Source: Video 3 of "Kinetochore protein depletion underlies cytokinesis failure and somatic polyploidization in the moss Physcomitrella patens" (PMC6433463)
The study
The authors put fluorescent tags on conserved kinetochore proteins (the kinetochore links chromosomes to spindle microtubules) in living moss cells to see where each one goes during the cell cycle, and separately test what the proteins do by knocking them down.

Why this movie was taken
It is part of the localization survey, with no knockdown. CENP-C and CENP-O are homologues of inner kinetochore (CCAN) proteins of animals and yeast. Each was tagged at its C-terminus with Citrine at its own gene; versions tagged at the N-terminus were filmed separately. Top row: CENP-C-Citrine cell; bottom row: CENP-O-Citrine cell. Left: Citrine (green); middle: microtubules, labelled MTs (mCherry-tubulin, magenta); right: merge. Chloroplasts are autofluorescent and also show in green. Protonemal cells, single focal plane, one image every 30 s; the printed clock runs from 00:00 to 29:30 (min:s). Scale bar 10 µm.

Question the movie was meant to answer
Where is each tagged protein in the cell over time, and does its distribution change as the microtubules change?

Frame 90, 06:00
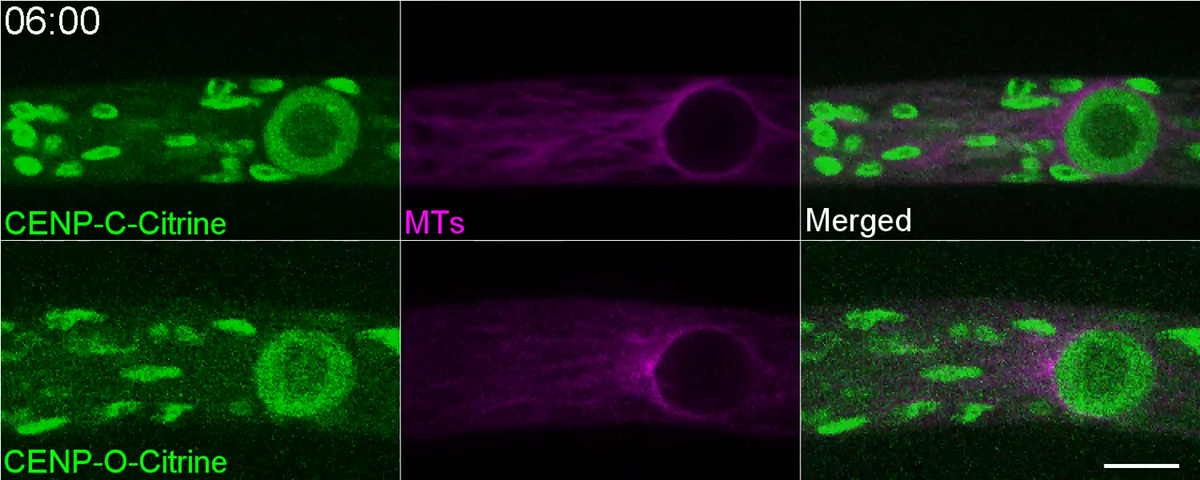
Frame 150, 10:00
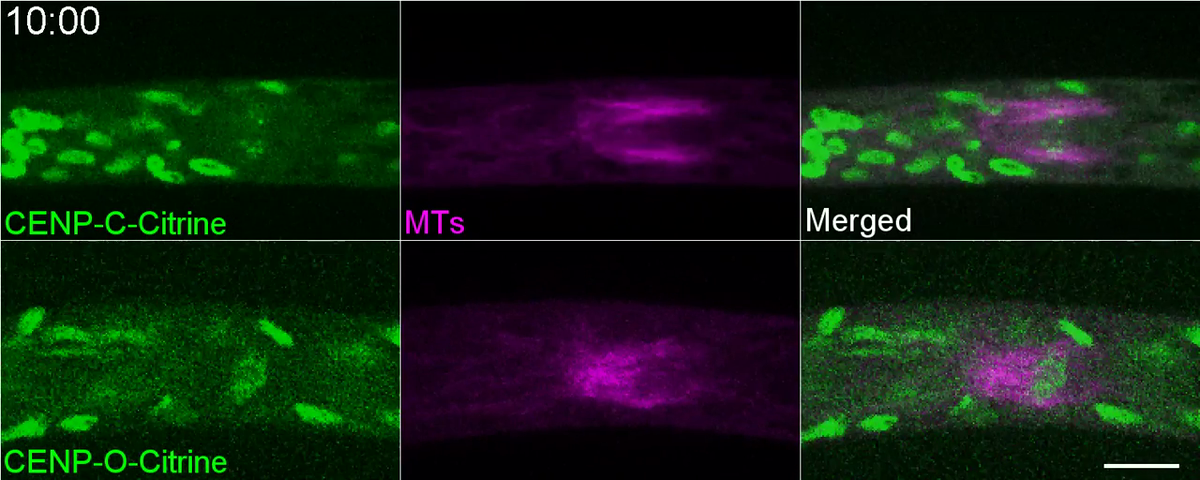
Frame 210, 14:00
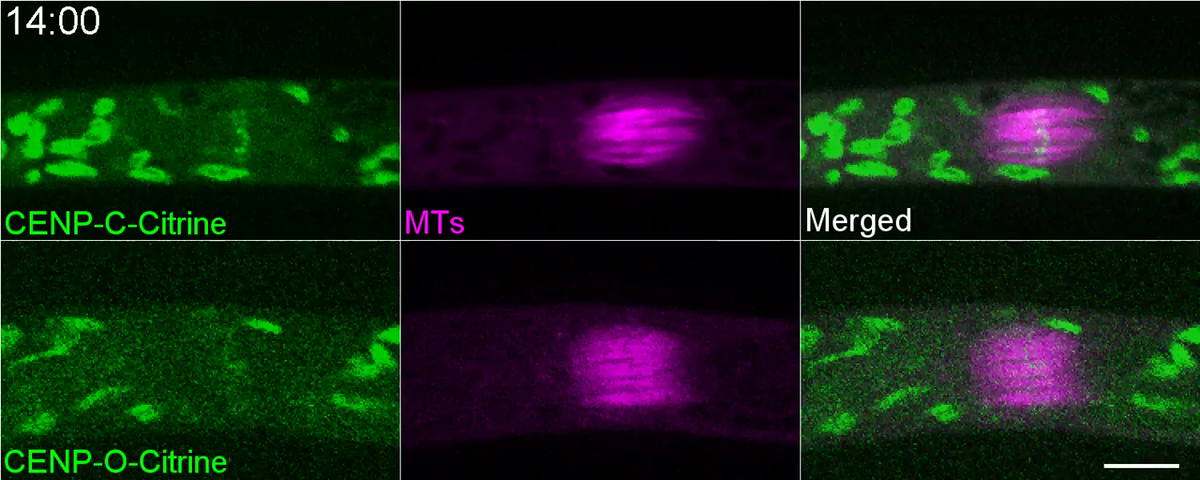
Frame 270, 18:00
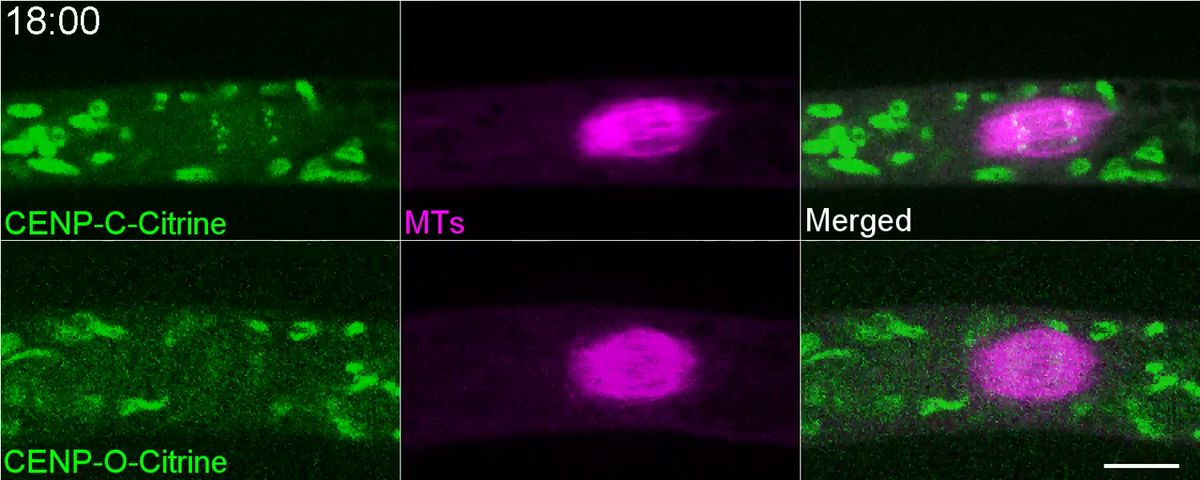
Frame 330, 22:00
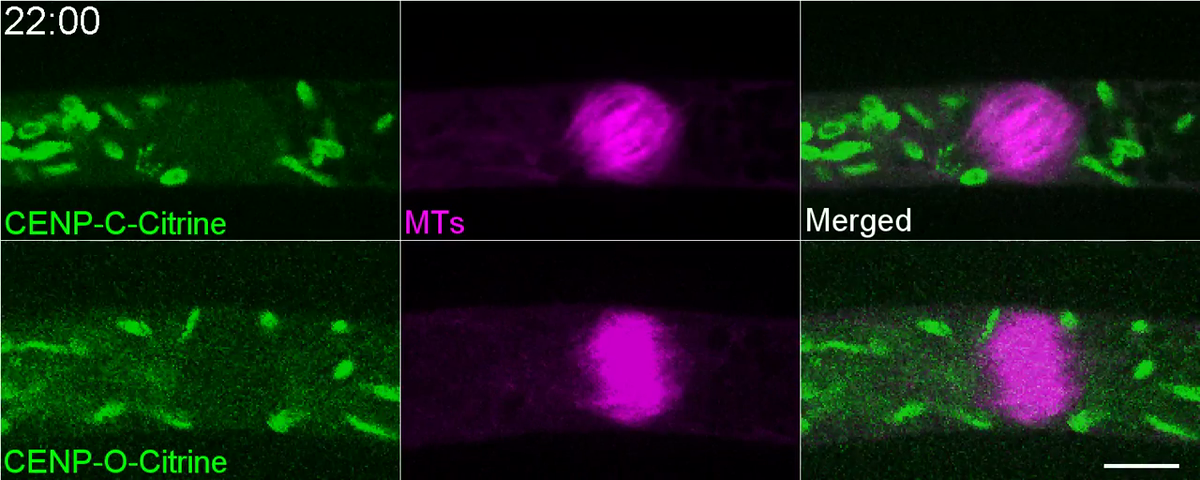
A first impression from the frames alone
A faint CENP-O fraction travels with the chromosomes from prometaphase through anaphase. Most CENP-O disperses when the envelope opens. A weak excess then gathers as an oval patch at the open end of the spindle (from 09:30), narrows to an equatorial band (11:30-17:00) and splits into two sets that part at about the pace of CENP-C (18:00-19:00). Following chromosomes through three movements is hard to explain as leftover soluble protein. CENP-O is a peripheral CCAN subunit elsewhere, so weak or partial recruitment in moss, at centromeres or along chromatin, would be informative. The signal is dim, has no resolved dots and comes from one cell.

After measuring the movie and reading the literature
Moss CENP-O faintly rides along with dividing chromosomes
In the two moss cells filmed, a small part of the protein CENP-O, which the source paper says is never enriched at kinetochores, gathers where chromosomes line up and then splits into two groups that move apart about as fast as a true kinetochore protein does.

What is missing comes first: no movie shows CENP-O together with a chromosome marker, and there is no free-Citrine control, z-stack or photobleaching. That the signal sits on chromosomes is therefore inferred from position and motion, in two cells.

CENP-O belongs to the inner kinetochore of yeast and vertebrates; tagged human CENP-O sits at kinetochores in interphase and mitosis. The moss paper reports a "complete lack of kinetochore localization" and suggests that plants lost the kinetochore-enriched CCAN, though one legend mentions "weak midzone localization from prometaphase to anaphase".

The first reader's observation holds. Reduced to its 60 real time points, the C-terminally tagged cell shows an oval patch at the forming spindle, a plate, then two sets. The plate is brighter than both spindle body and cytoplasm (74-81 against 49-53 and 63-69), so it is not just exclusion from the spindle. The sets part from 2.8 to 12.8 µm in 90 s, against 3.8 to 13.0 µm for CENP-C in the other cell, and the midzone then turns dark in green. "Midzone" fits metaphase, not anaphase; Borealin, which does stay in the middle, looks different.

The N-terminally tagged cell in Video 1 repeats it: a plate 1.37 times its flanks, then two weak sets. CENP-S and KNL2 give 1.02 and 0.99; CENP-A and CENP-C give 8.1 and 5.8. Because stray peaks occur in the control cells and the N-tag split is ragged, I scored two sets parting at constant speed: 0.28 and 0.10 for the two CENP-O cells, at 6 and 7 µm/min; 0.016 for CENP-S, -0.03 for KNL2 and at most 0.033 for CENP-O outside anaphase; CENP-A and CENP-C are found at 6.0-6.5 µm/min. The effect is in 2 of 2 CENP-O cells and 0 of 2 control cells.

Where CENP-O sits is unsettled. Its plate is thicker than the CENP-A and CENP-C plates (2.5 against 1.8 and 1.5 µm), nearer the histone plate (about 3 µm), and shows no dots. This leans towards broad chromatin, but noise would also blur centromere dots. An untagged paralog remains and function of the tagged copy is unverified.

New, as far as I found, is the split and travel; the faint equatorial signal was already in the source. Arabidopsis CENP-O is reported as cytoplasmic throughout. Since chromosome association is the known habit of CENP-O elsewhere, this is a modest correction: a new case of a known kind.

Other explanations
1. Leftover soluble nuclear protein or volume exclusion, about 7%. For: most CENP-O is nuclear and disperses at envelope breakdown; no free-Citrine control. Against: equator is brighter than cytoplasm, then splits; CENP-S, also nuclear before breakdown, shows neither. Limit: one CENP-S cell, displayed at another contrast; KNL2 is a weaker control, having little mitotic signal.
2. Midzone microtubules, as the paper's caption suggests, about 3%. For: equatorial until 17:00. Against: midzone is dark in green from 19:00 (46-51) where tubulin is dense. Borealin in the same survey shows what a true midzone protein looks like: it stays at the middle in anaphase and telophase.
3. Tubulin bleed-through, under 1%: green is lowest where magenta is brightest after 18:00.
4. Chloroplast light, about 2%. For: right set lies near chloroplasts from 19:00. Against: masked profiles keep both sets, and two cells show them.
5. Noise or contrast: Video 1 CENP-O contrast is enhanced, so its 1.37x is not comparable in absolute terms. Noise windows reach only 0.033 against 0.28 and 0.10.
6. Tag or paralog effect: tagged gene is CENP-O_2, an untagged paralog remains, function unverified. Both tag ends agree; Citrine-driven sticking to chromosomes is not excluded, though CENP-S-Citrine does not do it.

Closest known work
PMC6433463 (source, opened): nearest. Same cells; weak midzone CENP-O from prometaphase to anaphase. Left as new: the signal splits and parts at kinetochore speed.
PMC12526889 (Arabidopsis kinetochore survey, opened at passages): CENP-O cytoplasmic throughout the cycle, rarely detected in pull-downs; cites moss as having only CENP-C at kinetochores. Differs: moss CENP-O is nuclear and a minor pool travels with the chromosomes.
PMC3445539 (human CENP-P/O/R/Q/U, opened at passages): tagged CENP-O at kinetochores in interphase and mitosis with either tag end. Same: chromosome-associated in mitosis; differs: kinetochore-specific, also in interphase.
PMC4129241 (not opened; abstract opening): CENP-O complex constitutively at vertebrate kinetochores.
Eight searches - seven calls listed, no plant CENP-O on mitotic chromosomes found in titles or abstract openings; the search does not cover full text.

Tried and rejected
A kymograph over the whole cell height showed only a trace of O, replaced by chloroplast-masked profiles. Free-angle width fits failed at some times. Simple peak-finding gave stray peaks in control cells, so a moving two-set test with null windows was added. The first H2B script failed, redone; saturated display makes that width an upper guide. An O-behind-C lag cannot be tested across unsynchronised cells. A dots-versus-diffuse decision from unevenness was not possible at this noise.

